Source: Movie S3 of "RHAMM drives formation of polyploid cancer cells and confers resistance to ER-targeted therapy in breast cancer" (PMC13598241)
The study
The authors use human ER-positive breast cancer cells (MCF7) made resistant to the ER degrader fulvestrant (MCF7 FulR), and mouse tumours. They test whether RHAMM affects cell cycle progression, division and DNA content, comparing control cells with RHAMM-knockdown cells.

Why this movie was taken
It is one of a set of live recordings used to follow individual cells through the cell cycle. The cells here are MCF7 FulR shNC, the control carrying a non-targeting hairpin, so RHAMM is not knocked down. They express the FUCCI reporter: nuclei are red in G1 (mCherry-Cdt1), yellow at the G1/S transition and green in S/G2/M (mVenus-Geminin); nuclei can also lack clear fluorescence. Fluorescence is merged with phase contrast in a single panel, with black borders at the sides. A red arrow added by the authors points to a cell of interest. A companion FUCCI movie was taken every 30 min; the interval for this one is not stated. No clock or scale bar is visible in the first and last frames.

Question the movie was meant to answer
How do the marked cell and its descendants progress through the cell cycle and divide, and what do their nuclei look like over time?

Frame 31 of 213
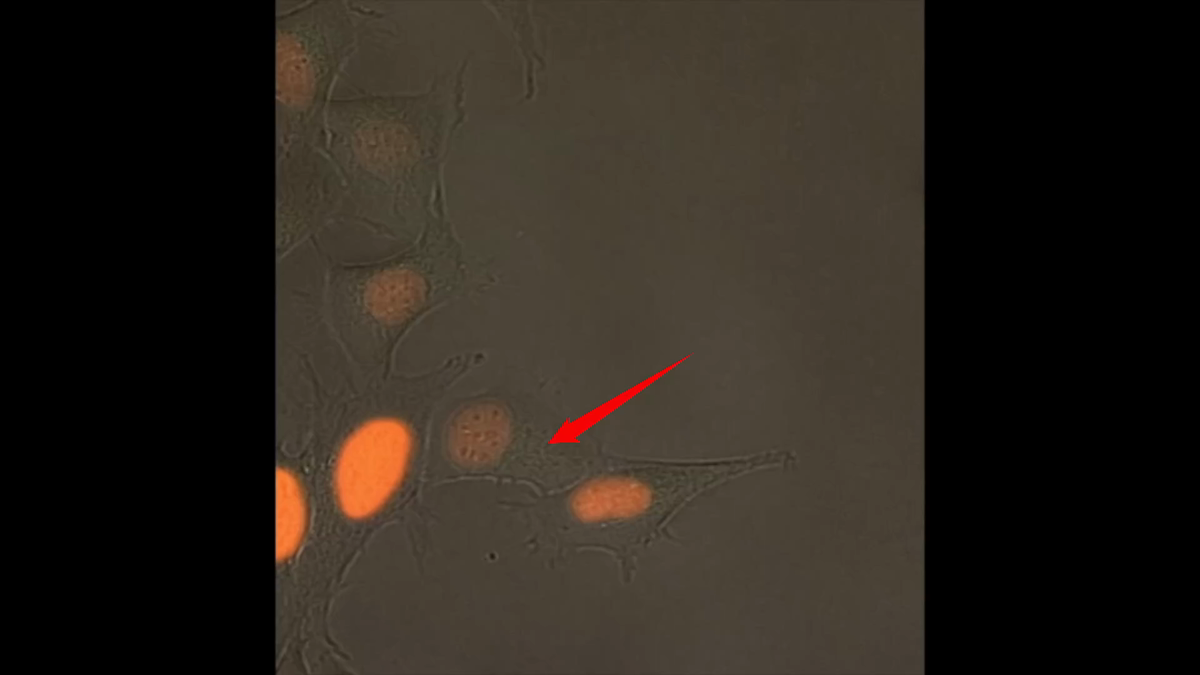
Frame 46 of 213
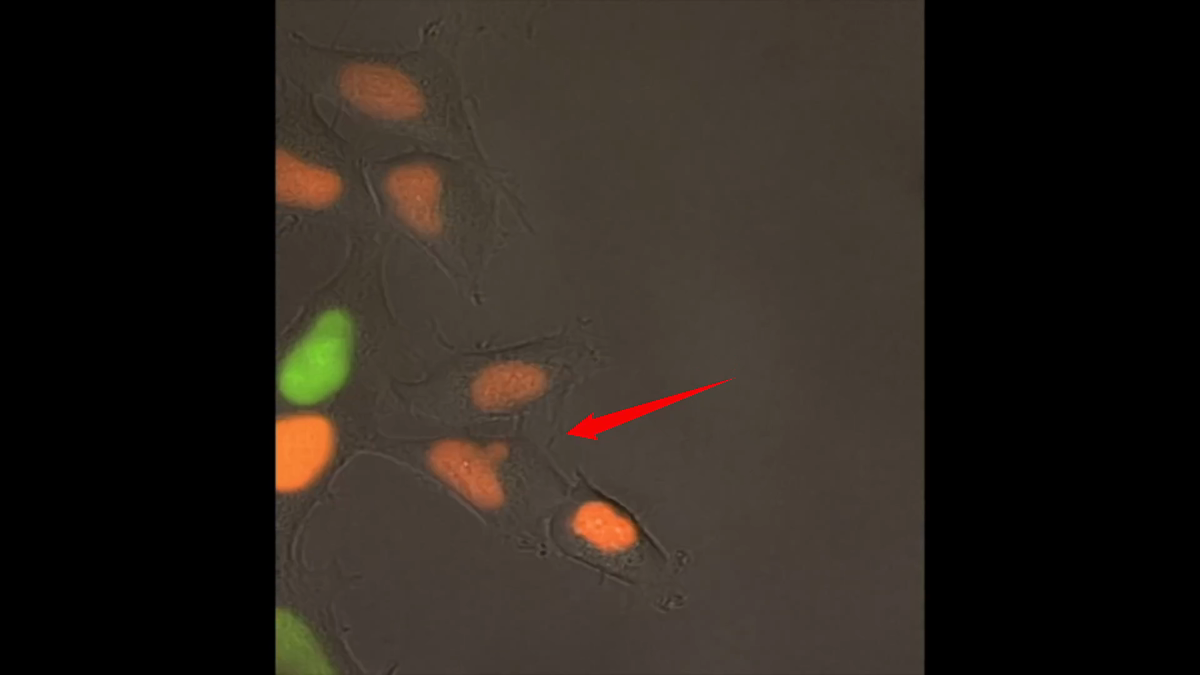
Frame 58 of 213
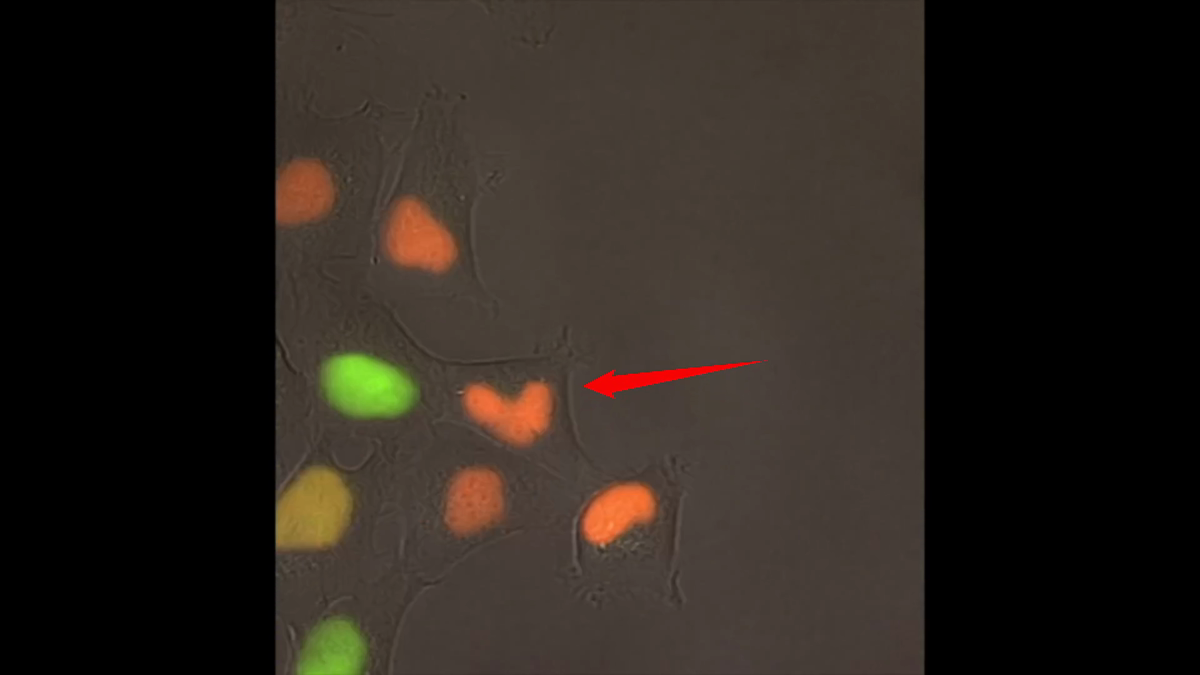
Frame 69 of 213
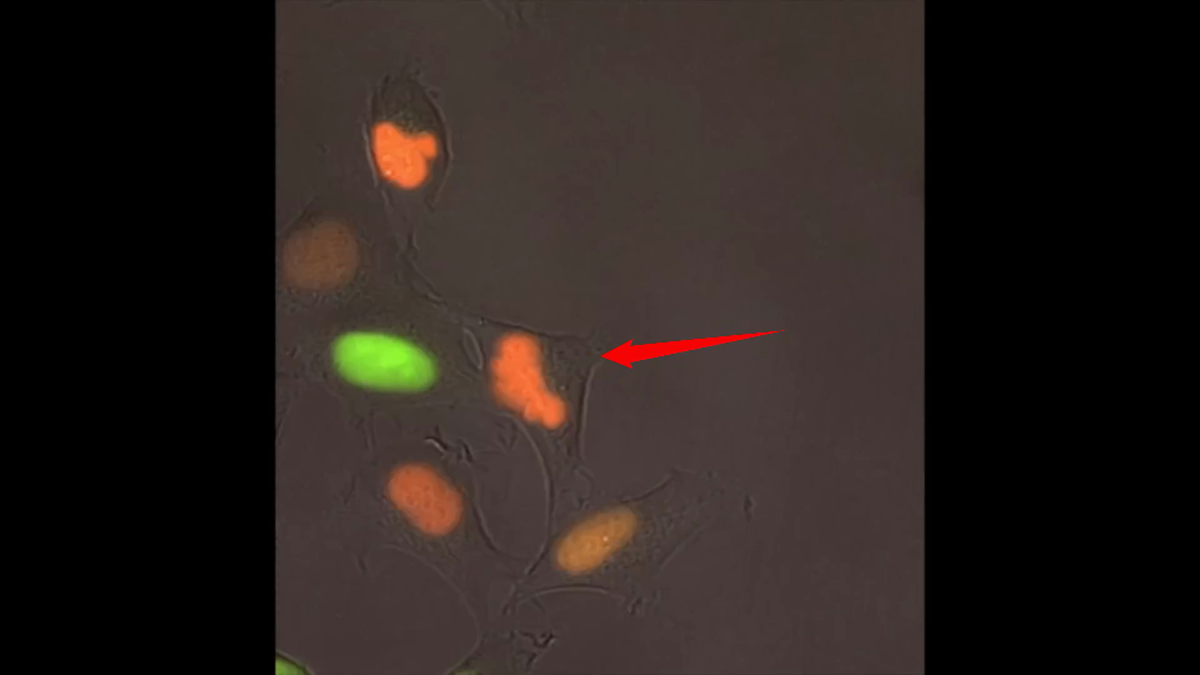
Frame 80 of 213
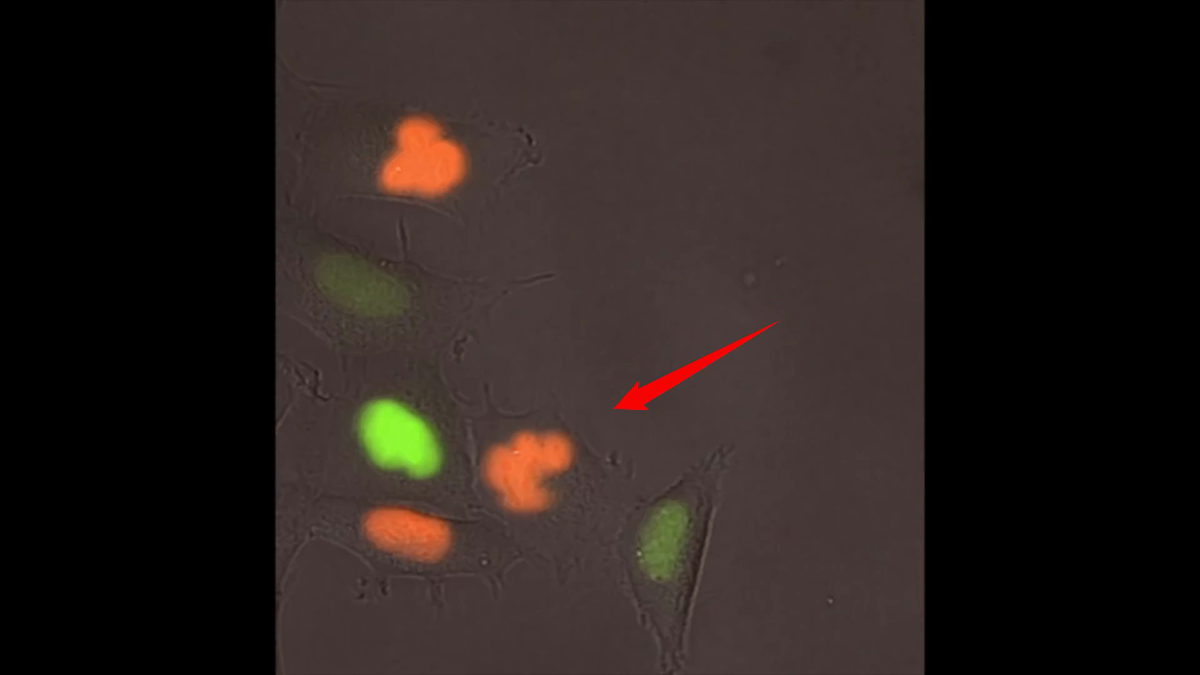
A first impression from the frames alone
A nucleus rebuilt round becomes a deep rosette during interphase, yet the cell makes a two-way division. The frames show a round nucleus at 31, a notch by 43-46, a C shape by 80-85 and a many-lobed ring by 169-187. The cell then rounds up (200) and forms two similar daughters (204), each with one visible faint nucleus at 211. Lobing therefore arose in interphase, not from mis-segregated chromosomes at mitotic exit, and it did not block G1/S or mitosis. A static image at 170-187 could be scored as a multinucleate or fragmented nucleus. The hollow always faces granular cytoplasm, where the centrosome and Golgi usually sit. Inference: microtubule or motor forces act on a soft or oversized envelope. Extra DNA is possible but was not measured.

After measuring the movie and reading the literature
Round nucleus becomes rosette, then cell divides in two
In one followed drug-resistant breast cancer cell, a nucleus that was round after an ordinary two-way division folded step by step into a many-lobed rosette between divisions, and the cell then split into two daughters with one visible nucleus each; a second cell in the same movie did much the same, although its own birth was not seen.

Not tested first: whether the lobes are joined in three dimensions, what pulls on the envelope, and how much DNA the cell holds. The movie has no marker for any of these.

What is seen is a nucleus changing shape between two divisions. Movie S3 has 55 distinct images, taken every 30 min if the Methods apply. The marked mother splits in two (9-13). At 16-24 the followed daughter's nucleus is oval in phase, but its colour is too faint to measure and gives low, blocky values. At 28-31 it is clear, single and convex, with no separate fluorescent body. Indentation begins at 35-43. Solidity falls to about 0.85-0.90 in late G1 and 0.75-0.81 in much of S/G2, then is 0.985 when the cell rounds. Two smooth neighbours never fall below 0.90 in 47 and 53 images, so display or focus is an unlikely cause. A close pass at 46-54 is resolved by intensity and shape.

The cell divides in two at 204, with one faint nucleus visible in each daughter by 211. One daughter is partly hidden and chromosomes are unmarked, so accurate segregation is not shown. A second cell, whose birth is not seen, begins convex to mildly indented, becomes trilobed and divides in two. That makes 2 of 2 lobed cells, with the full sequence in one.

Several results limit the reading. One small lobe segments separately at 181-185. The hollow is more textured than its surroundings in 23 of 36 images but not in 13, so 'always' fails, although at onset both cells indent towards granular cytoplasm. Lobed nuclei are large, so polyploidy remains possible; the rounded cell matches its mother in area, which argues only against doubling in this generation.

No other movie repeats the sequence (0 of 4). S1, S4 and S5 show cells with several nuclei, in S1 after abnormal divisions. S2 knockdown nuclei are mostly smooth, but zoom and fields differ.

The Movie S3 legend already reports a bipolar division, a rosette-like nucleus and a later division. The Discussion cites the same movie for ring nuclei made by aberrant divisions after cytokinesis failure, which is not what the marked cell does. Fig. S4 adds no rosette data; the Fig. 3 image was unavailable. The nearest opened work is microtubule-dependent lobing in HL-60 cells. What remains new is modest: live timing in these resistant cells, in two examples.

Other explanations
1. Mis-segregation or micronucleation at mitotic exit: about 10-12%. For: S1-type cells do this; early images are faint; one lobe looks detached. Against: two-way division at 13; convex single nucleus at 28-31.
2. Separate nuclei made by interphase budding or fragmentation: about 10-15%. For: deep clefts, detached lobe at 181-185. Against: lobes mostly continuous and change between images; one visible nucleus per daughter. A z-stack would decide.
3. Oversized or polyploid nucleus buckling with growth: possible contributor, about 25%. For: lobed nuclei reach about 5000-6600 px versus about 3500-4100 px for the smooth neighbour in green; rounded arrowed cell is larger than some others. Against: rounded area matches its own mother (5653 versus 5882 px), lobing starts at about 2700-3400 px. Starting ploidy is unknown.
4. Neighbour swap: <5%.
5. Phototoxicity or drug-resistance background as trigger: cannot tell.

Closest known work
Nearest: PMC516025 (opened). HL-60 nuclei go from ovoid to lobulated; nocodazole prevents it, and lobes often surround the centrosomal region; low lamin plus dynein pull proposed. Same geometry and possible mechanism; differs in being induced blood-cell differentiation, not cycling carcinoma cells followed to division.
PMC12863304 (opened): paclitaxel deforms cancer-cell nuclei in interphase through SUN2 and lamin A/C. Same timing; needs drug.
PMC13327547 (opened): pronounced progerin lobulation follows division and reassembly. Opposite timing.
Listings only, not opened: PMC8019731 (neutrophil hypersegmentation), PMC4350100 (lobulation from telophase defects), PMC9957731 and PMC5177773 (live PGCC tracking).
Left as new: live timing in fulvestrant-resistant MCF7 cells, from convex nucleus through lobing to two-way division (2 cells, one with its birth seen).

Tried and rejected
Held frames: only distinct images analysed. Neighbour swap: rejected by intensity and shape. One oval-cell track jumped to the arrowed cell and was replaced. Sister as internal control: link at 20-28 ambiguous, not claimed. Colour solidity at 16-24: discarded as compression-limited, although its low values go against a convex start. 'Hollow always faces granular cytoplasm': 23 of 36, 13 against. RHAMM dependence: unmatched fields. S5, which carries tubulin, as a mechanism test: its cell is already multinucleate, so it does not show folding of one nucleus. Doubling of DNA: no sign in rounded size, but not a DNA measurement.

